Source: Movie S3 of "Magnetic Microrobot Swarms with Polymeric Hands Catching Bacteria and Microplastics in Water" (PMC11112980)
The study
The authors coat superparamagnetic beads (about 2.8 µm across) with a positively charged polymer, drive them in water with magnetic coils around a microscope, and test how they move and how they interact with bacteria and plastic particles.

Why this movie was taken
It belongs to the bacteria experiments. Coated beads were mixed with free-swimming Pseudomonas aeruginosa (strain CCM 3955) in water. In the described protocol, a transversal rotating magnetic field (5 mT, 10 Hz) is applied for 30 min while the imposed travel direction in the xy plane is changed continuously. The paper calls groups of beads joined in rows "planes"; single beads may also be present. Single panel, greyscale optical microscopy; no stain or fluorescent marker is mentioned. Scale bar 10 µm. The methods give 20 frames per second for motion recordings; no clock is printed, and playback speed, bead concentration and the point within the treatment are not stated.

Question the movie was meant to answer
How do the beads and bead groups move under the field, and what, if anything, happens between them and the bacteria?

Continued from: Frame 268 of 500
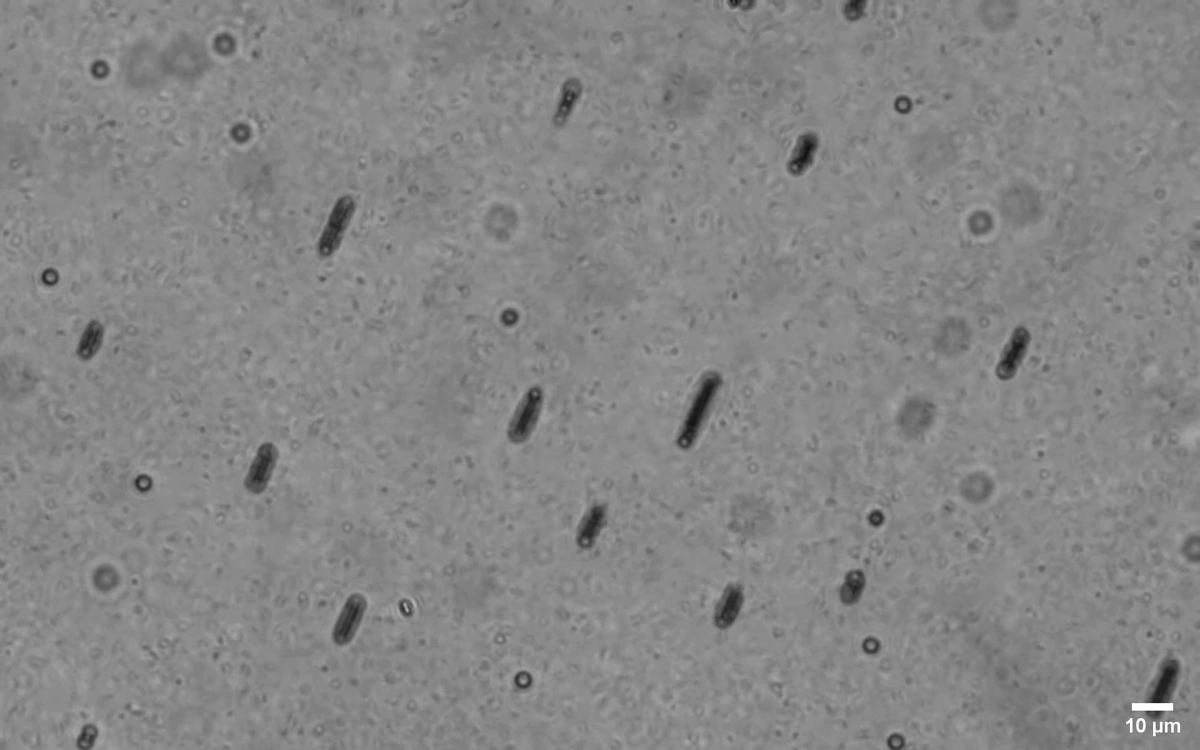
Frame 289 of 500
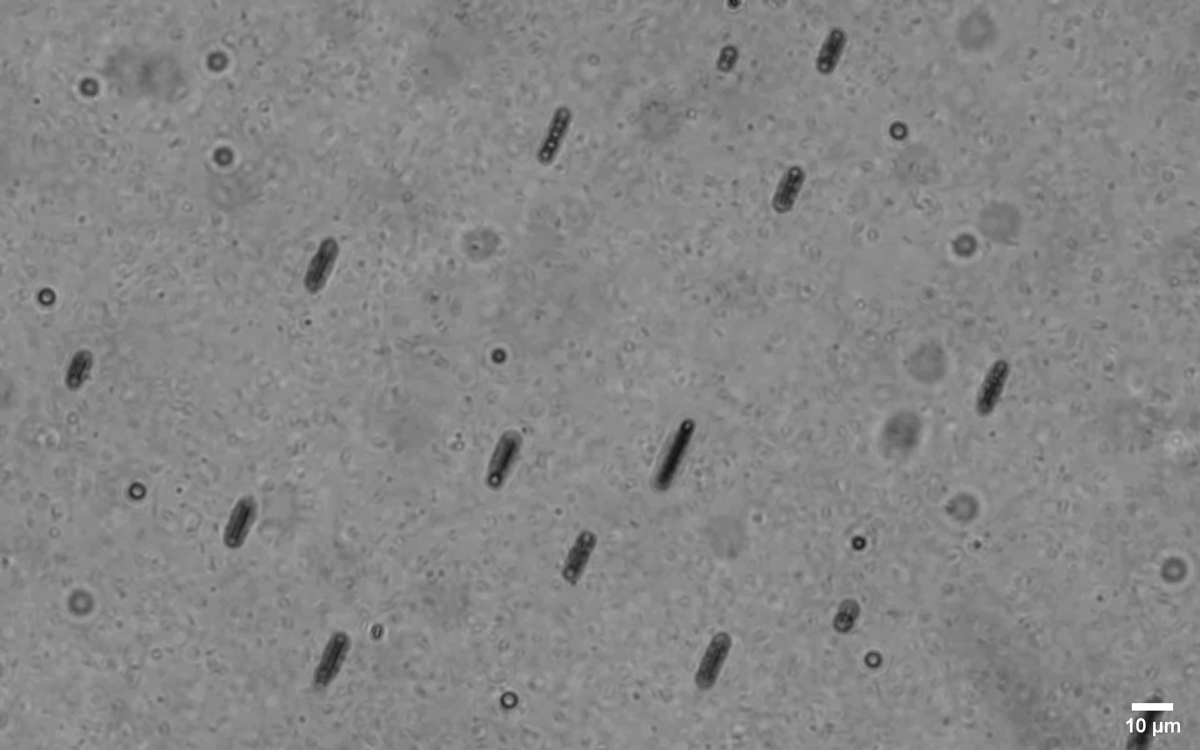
The field keeps driving the bead planes along a nearly constant long axis. Most cover about 8-14 µm without visible joining or shedding, while singles cover about 3-10 µm. One row again alternates between a short shape and a line of about four beads, as end-over-end turning predicts.

The small body speeds up to about 9 µm, roughly double its previous drift, nearly matching the 10-11 µm of its former group but staying about 13 µm to its side. Its course is shallower than the group's and its pace close to that of the faster blurred beads, so background flow carrying an unattached particle fits best. It has perhaps shifted to a faster-moving depth. Its bright-centred outline turns, then darkens and shrinks, consistent with tumbling or a height change; directed swimming is not demonstrated.

One compact group repeatedly shows a rough edge with small specks, and others look smoother. Captured bacteria could produce this, but so could unevenly packed beads. The background specks show no clear depletion.

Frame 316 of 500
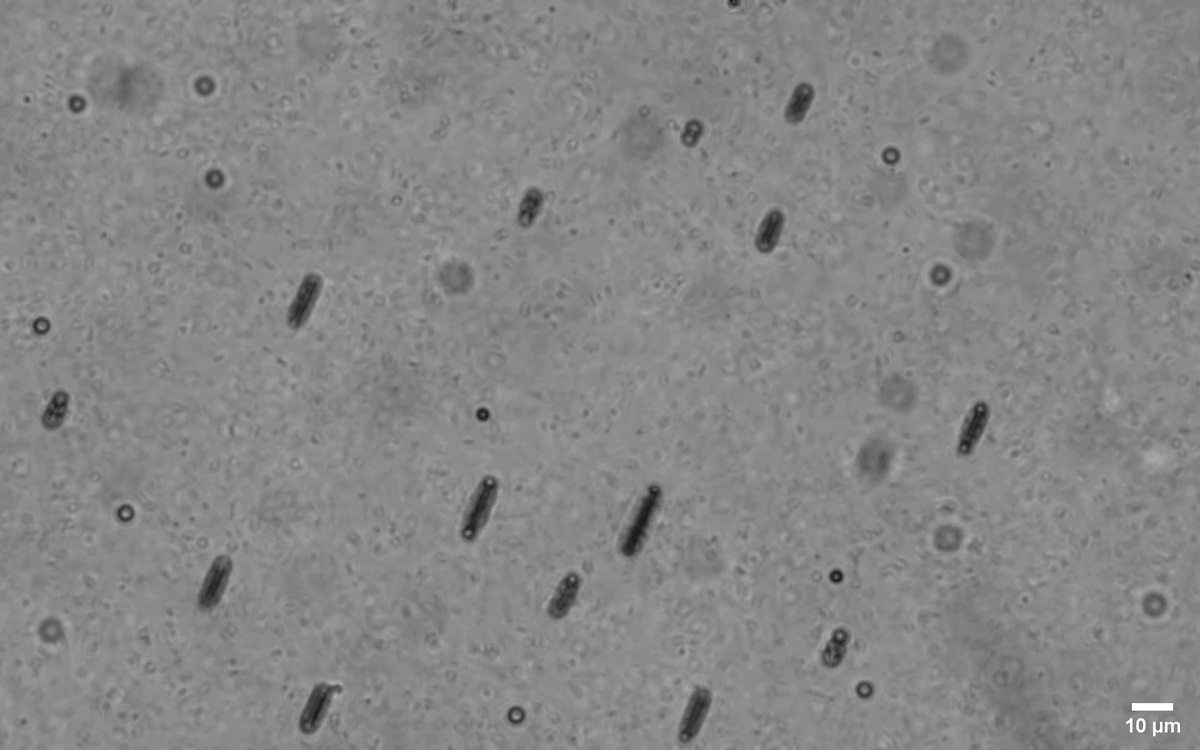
The small body is drawn back to its former group, and by the end its dark, bent outline appears to touch the group's rear flank. It covers about 16 µm against the group's 12, starting at nearly the group's pace and then almost doubling its speed as it closes in. Its outline darkens to a compact spot, then lengthens, probably as shear turns it. Electrostatic attraction reaches well under a micrometre in water, so it could hold the body on contact but could not pull it in from afar. Flow around the rolling plane probably did that, although swimming is not excluded.

I was therefore too quick to say that this body stayed outside the group's flow. Whether the contact is binding or only overlap or entrainment needs later frames.

The field holds the steep course, and groups cover about 10-18 µm without joining or shedding. Bacteria-sized specks show no clear thinning.

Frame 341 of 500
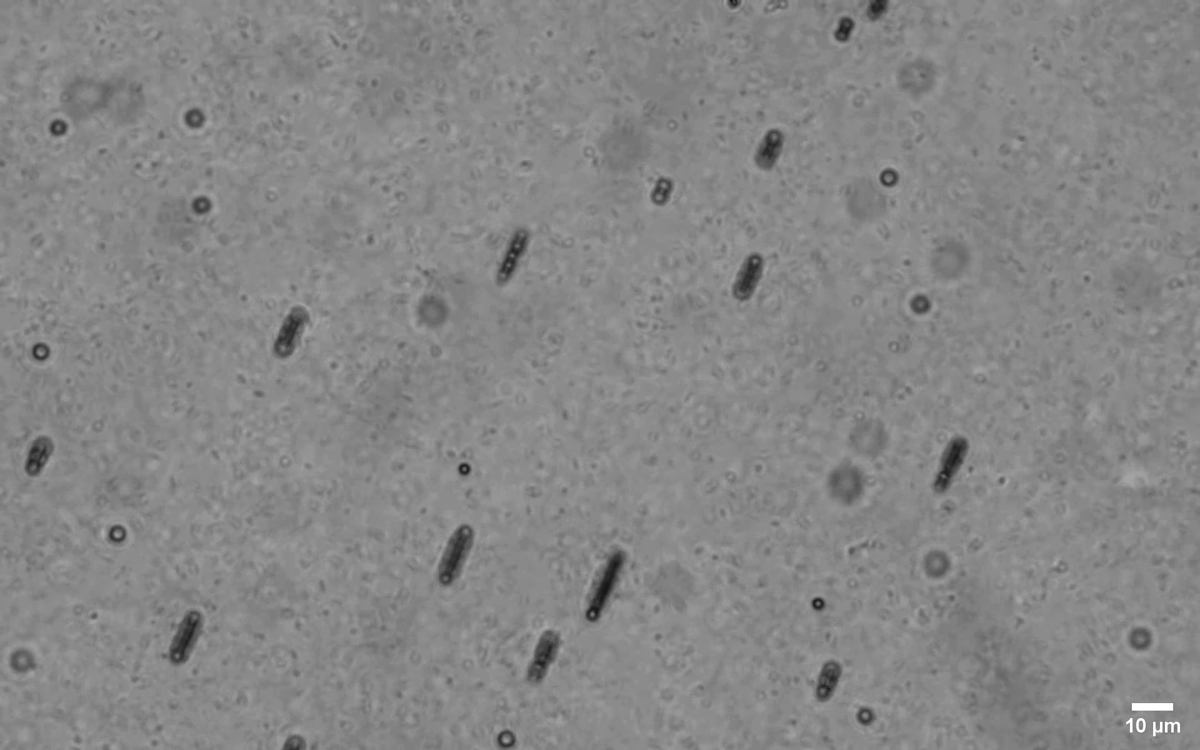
The bead planes keep rolling along a steady steep course, and the small body repeats its earlier behaviour. From the rear flank of its group it slides about 8-9 µm forward along the side within some 12 frames, while overlapping or touching it, until group and body leave the view. It is therefore not fixed to one place on the plane's outline. The slide resembles its earlier passage from rear to front and fits circulation in the flow beside a rolling plane, although being carried round on the plane's rim cannot be excluded at this sampling.

Some of the bacteria-sized specks are evidently swimming: several leave straight, evenly spaced tracks across or against the groups' course, while most drift with it at about 0.23 µm per frame. None can be followed onto a bead, and the specks show no clear thinning.

The field holds the remaining long axes nearly constant, and groups cover about 8-18 µm without visible joining or shedding. One compact group opens into a line of about four beads, again fitting end-over-end rotation. The longest group covers about 18 µm, but a short one covers about 16, and one small, dark single covers 14 against 5-9 for most in-focus singles, so height above the surface probably matters as well as size. Two small assemblies enter close together, not visibly joined.

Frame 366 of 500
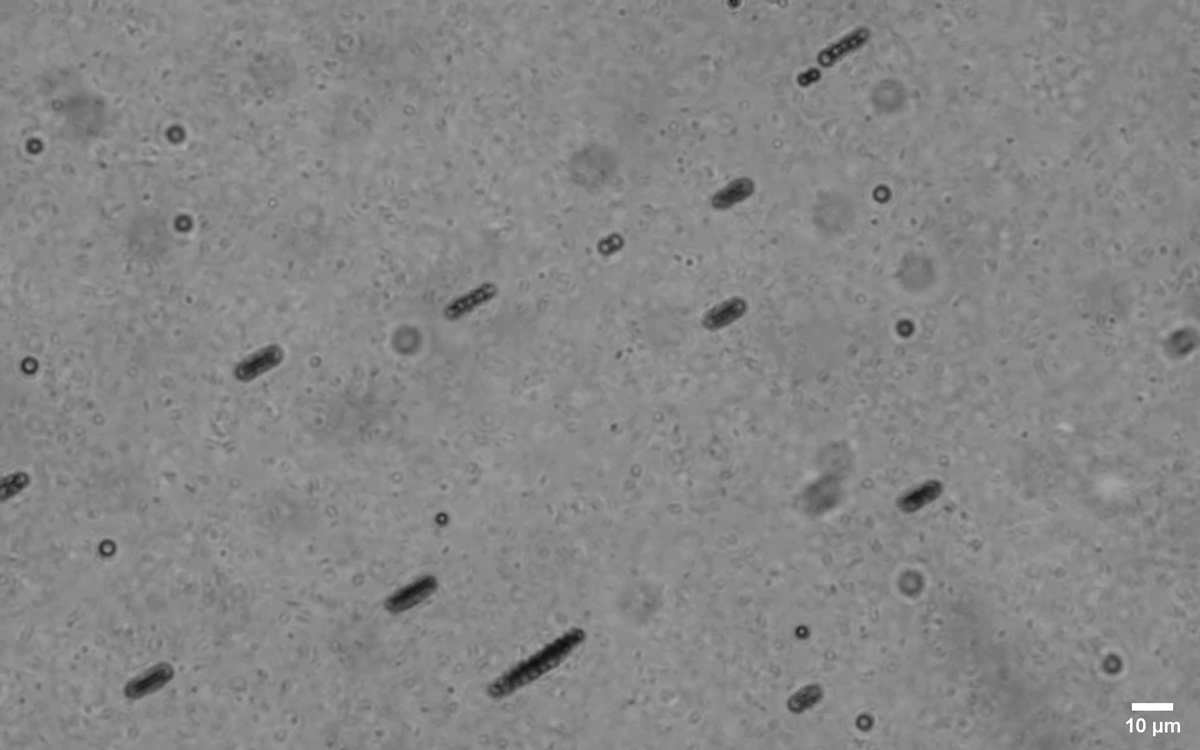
The longest plane catches the short group ahead of it and dipolar attraction joins them, making the largest assembly yet. They touch nearly end to end about halfway through and then move as one body, first about 20 µm long and finally a beaded line of about 28 µm, roughly ten bead diameters. The early shortening probably combines end-over-end turning with beads sliding into a shared plane; the joint survives as the field resumes steering, turning all long axes nearly 40° shallower.

Most groups cover about 10-15 µm, yet one bead pair covers about 18, so small assemblies can be among the fastest. Most in-focus singles cover only 4-8 µm, though the small dark one again covers about 13. The two newcomers are now seen to be a pair and a row of about four or five beads, nearly touching but still distinct.

Growth therefore comes from beads gathering beads: I see no trackable bacterial attachment, and the bacteria-sized specks show no clear thinning.

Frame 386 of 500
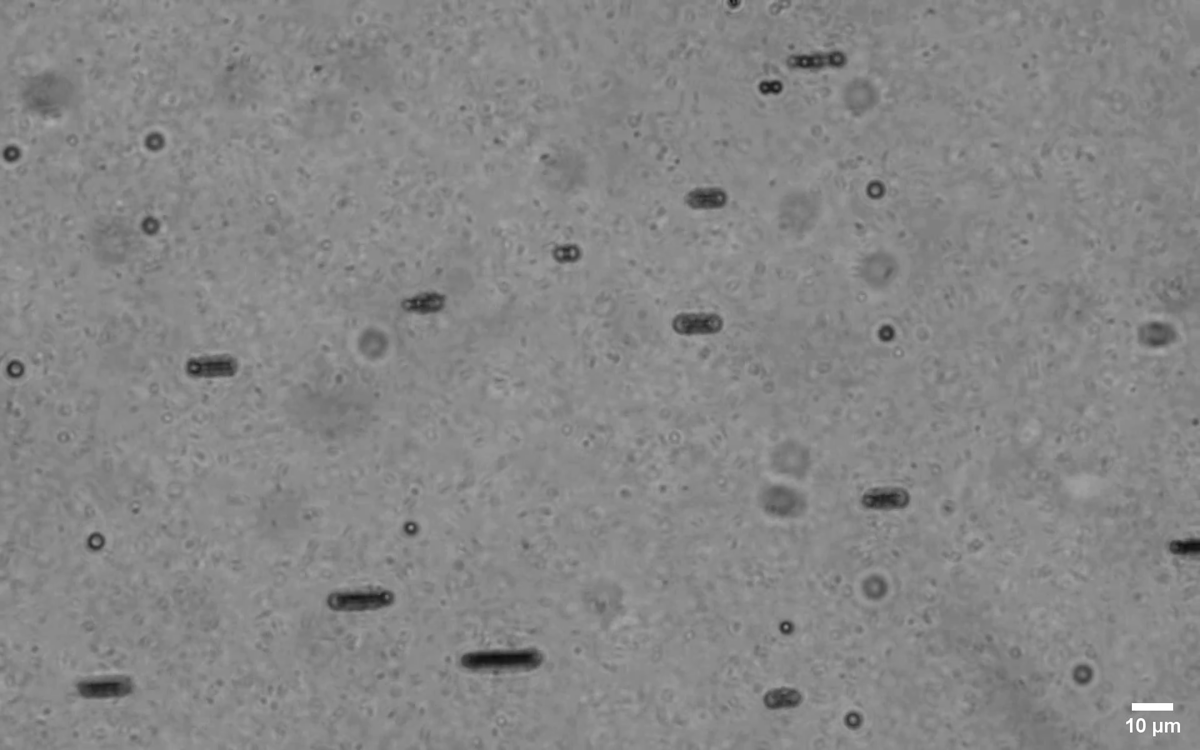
The field completes a turn: every bead plane swings its long axis about 30° shallower by mid-interval, then holds it while rolling on, most covering about 6-12 µm. Blurred assemblies turn too, so they are magnetic bead groups at other depths, not just passive markers of drift as I had treated blurred bodies. The bacteria-sized specks follow the same turn, drifting about 0.24-0.30 µm per frame along the new course, as cells carried in water stirred by the planes would.

Steering also tests which beads are bound. The newly merged plane turns as one body and sheds no visible beads. Its length keeps fluctuating between about 19 and 28 µm through the interval, as end-over-end turning of one bound assembly predicts. The neighbouring pair and four- or five-bead row, by contrast, each turn about their own centre and end up offset sideways by about 6 µm, so they had not joined.

Bacteria-sized specks show no trackable attachment to the planes and no clear thinning.

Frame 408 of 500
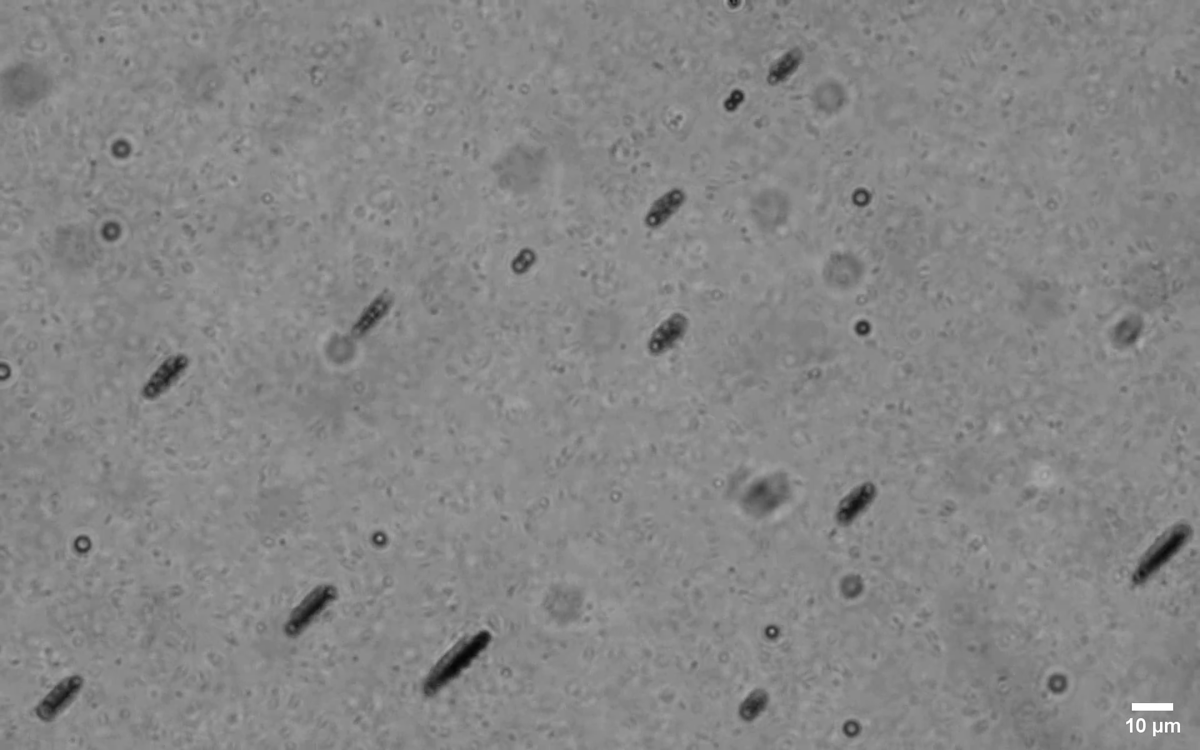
The field reverses its last turn: the bead planes roll on with their axes steady for about half the interval, then all swing roughly 45-50° steeper. Rows, pairs and the largest plane turn together, as expected when every assembly follows the same imposed rotation plane. Most cover about 7-13 µm, and their paths bend as they turn.

The largest plane stays joined through this sharper turn, its length fluctuating between about 20 and 27 µm. Its scalloped edge shows fairly regular bumps, which fits rows of beads better than attached cells. The pair and short row again turn separately.

Two blurred bodies draw together until they overlap, perhaps by dipolar joining at another depth, though they could simply lie one above the other. Bacteria-sized specks show no trackable attachment and no clear thinning.

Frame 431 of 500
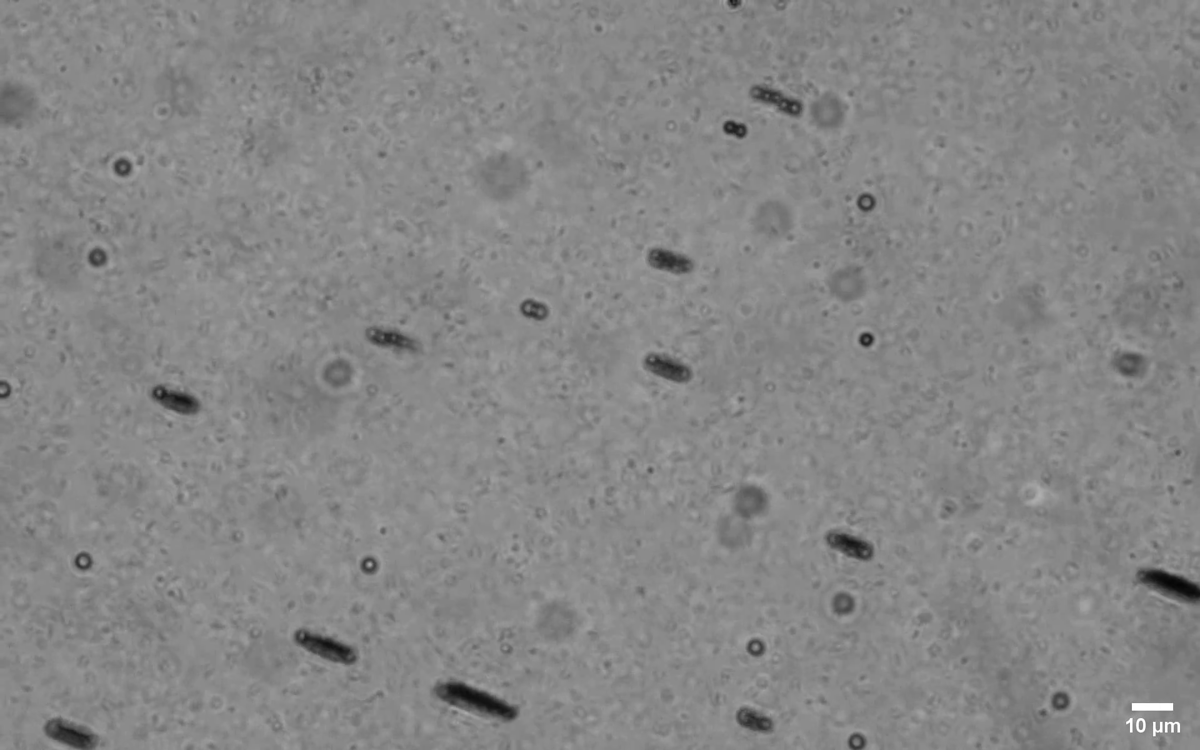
The field makes its widest turn so far, sweeping every in-focus bead assembly through about 110° while rolling continues. Paths bend with the axes, and several groups reverse their sideways travel, as re-steered rolling predicts. The bacteria-sized specks swing round with them, their drift turning through a similar angle at about 0.17 µm per frame. A steady background current would not do this; water dragged along by the turning planes would. Most groups cover about 6-13 µm, in-focus singles about 2-7 µm; one pair covers 12 µm, so small assemblies can still be fast.

The two largest planes shed no visible beads, so dipolar attraction withstands this turn. One row alternates between a compact shape and a clear line of four beads, and another has one end sharp while the other blurs, as expected of an upright assembly tilting through depth. The nearby pair remains separate.

The two overlapping blurred bodies now form distinct discs whose connecting line does not match the field-set axes; last interval's overlap was probably depth projection rather than joining. Bacteria-sized specks still show no trackable attachment to the beads and no clear thinning.

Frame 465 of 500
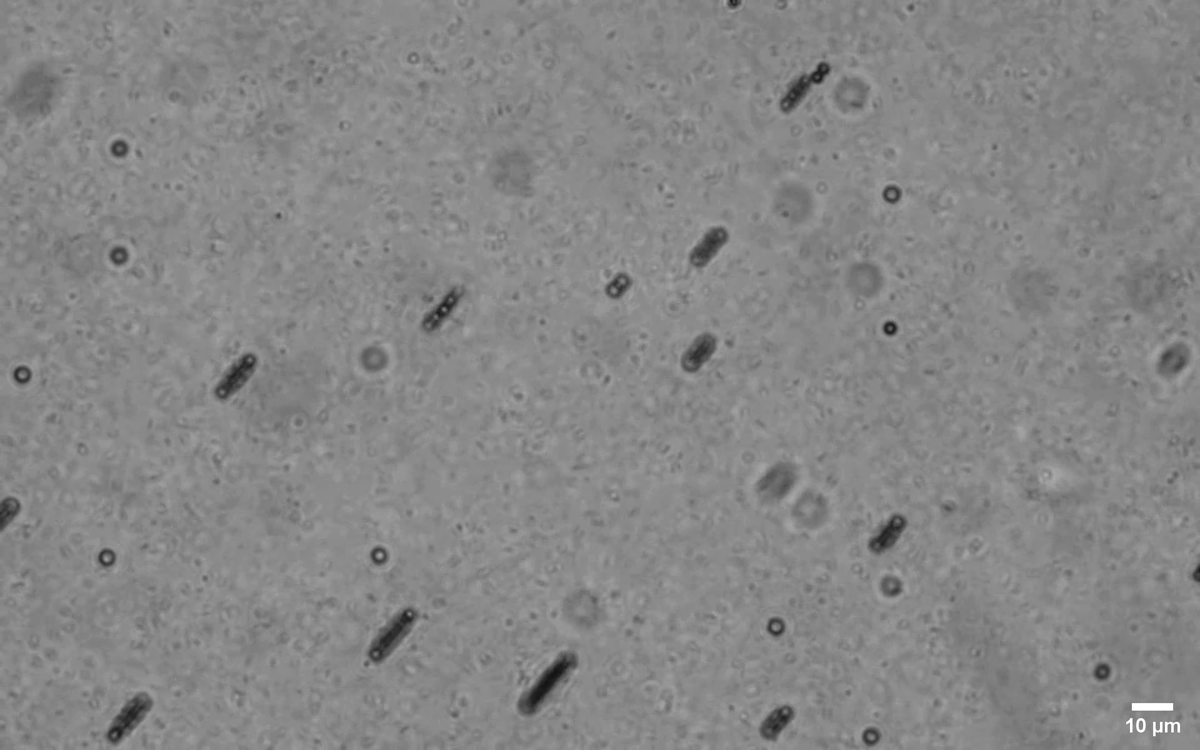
The field turns every bead assembly through roughly 75°, and this steering brings about a new union. The bead pair, which had turned separately beside its neighbouring row for several intervals, comes nearly into contact about halfway through and then lines up with the row's rear end. The joined body next shortens to a compact shape and ends about 16 µm long, with the small pair now at its front tip. That swap of ends is what a bound assembly turning end over end should show, so dipolar attraction probably captured the pair once the turn lined it up with the row. The pair could instead have slid along the flank.

Most groups are displaced about 9-18 µm and most in-focus singles 3-7 µm, yet another pair covers about 21 µm, so size alone still does not set speed. The two blurred bodies overlap and separate again, supporting depth projection over joining.

Most bacteria-sized specks drift round with the turning planes at about 0.2 µm per frame, while a few cross that course on straight tracks of their own, probably swimming cells. None is seen to attach, and their number shows no clear thinning.

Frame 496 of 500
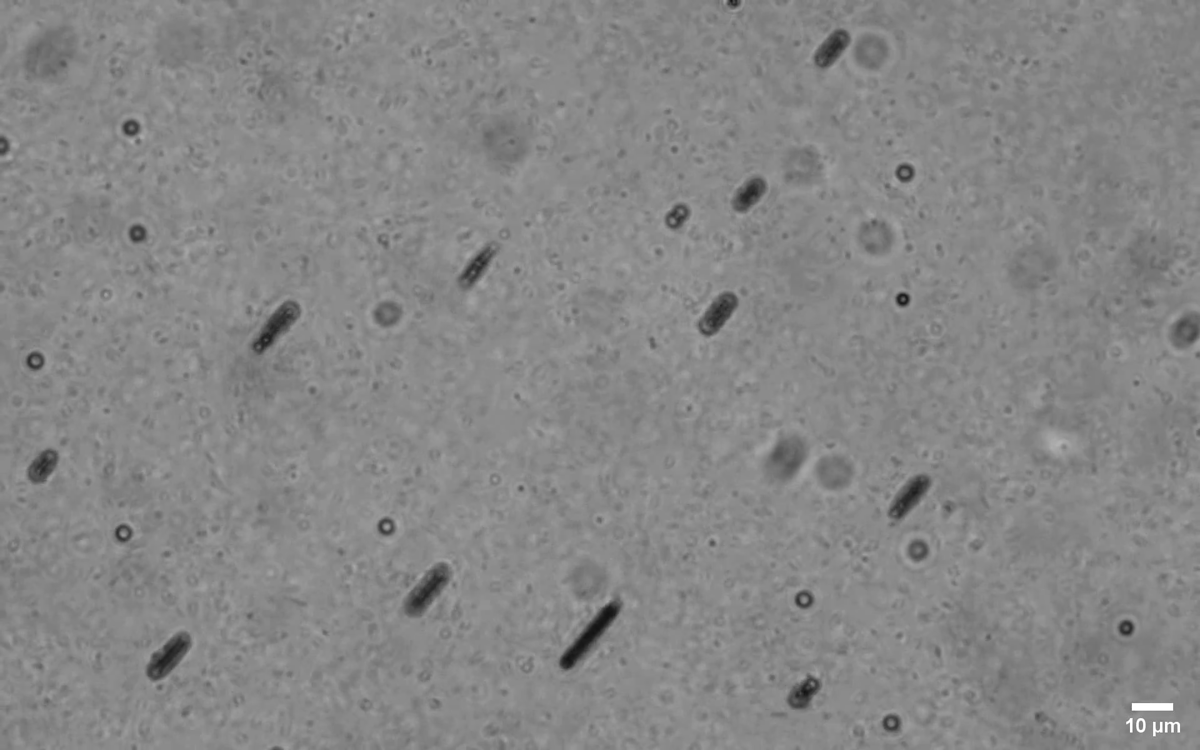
The field now holds a steady rolling direction, and the latest union survives it. The captured pair no longer appears as a separate body: the joined row stretches into a beaded line of about 18 µm, then stays compact at about 11-12 µm and travels as one. This supports dipolar joining over the pair sliding along the flank, with both sets of beads now turning end over end together.

Most groups cover about 10-18 µm along their axes and most in-focus singles about 5-8 µm, though one single covers about 12 µm. A free pair covers about 22 µm and closes from roughly 24 to 18 µm on the group ahead, but they have not met. The largest plane stays intact, its length fluctuating between about 20 and 28 µm.

So the movie shows steered rolling, beads gathering beads, and specks carried the same way in the stirred water, here about 7 µm over the interval. One short group ends with an uneven outline, which unevenly packed beads could explain as well as attached cells. Stable bacterial capture or thinning of the surrounding specks remains undemonstrated; cells on the coating could still be too small to resolve here.

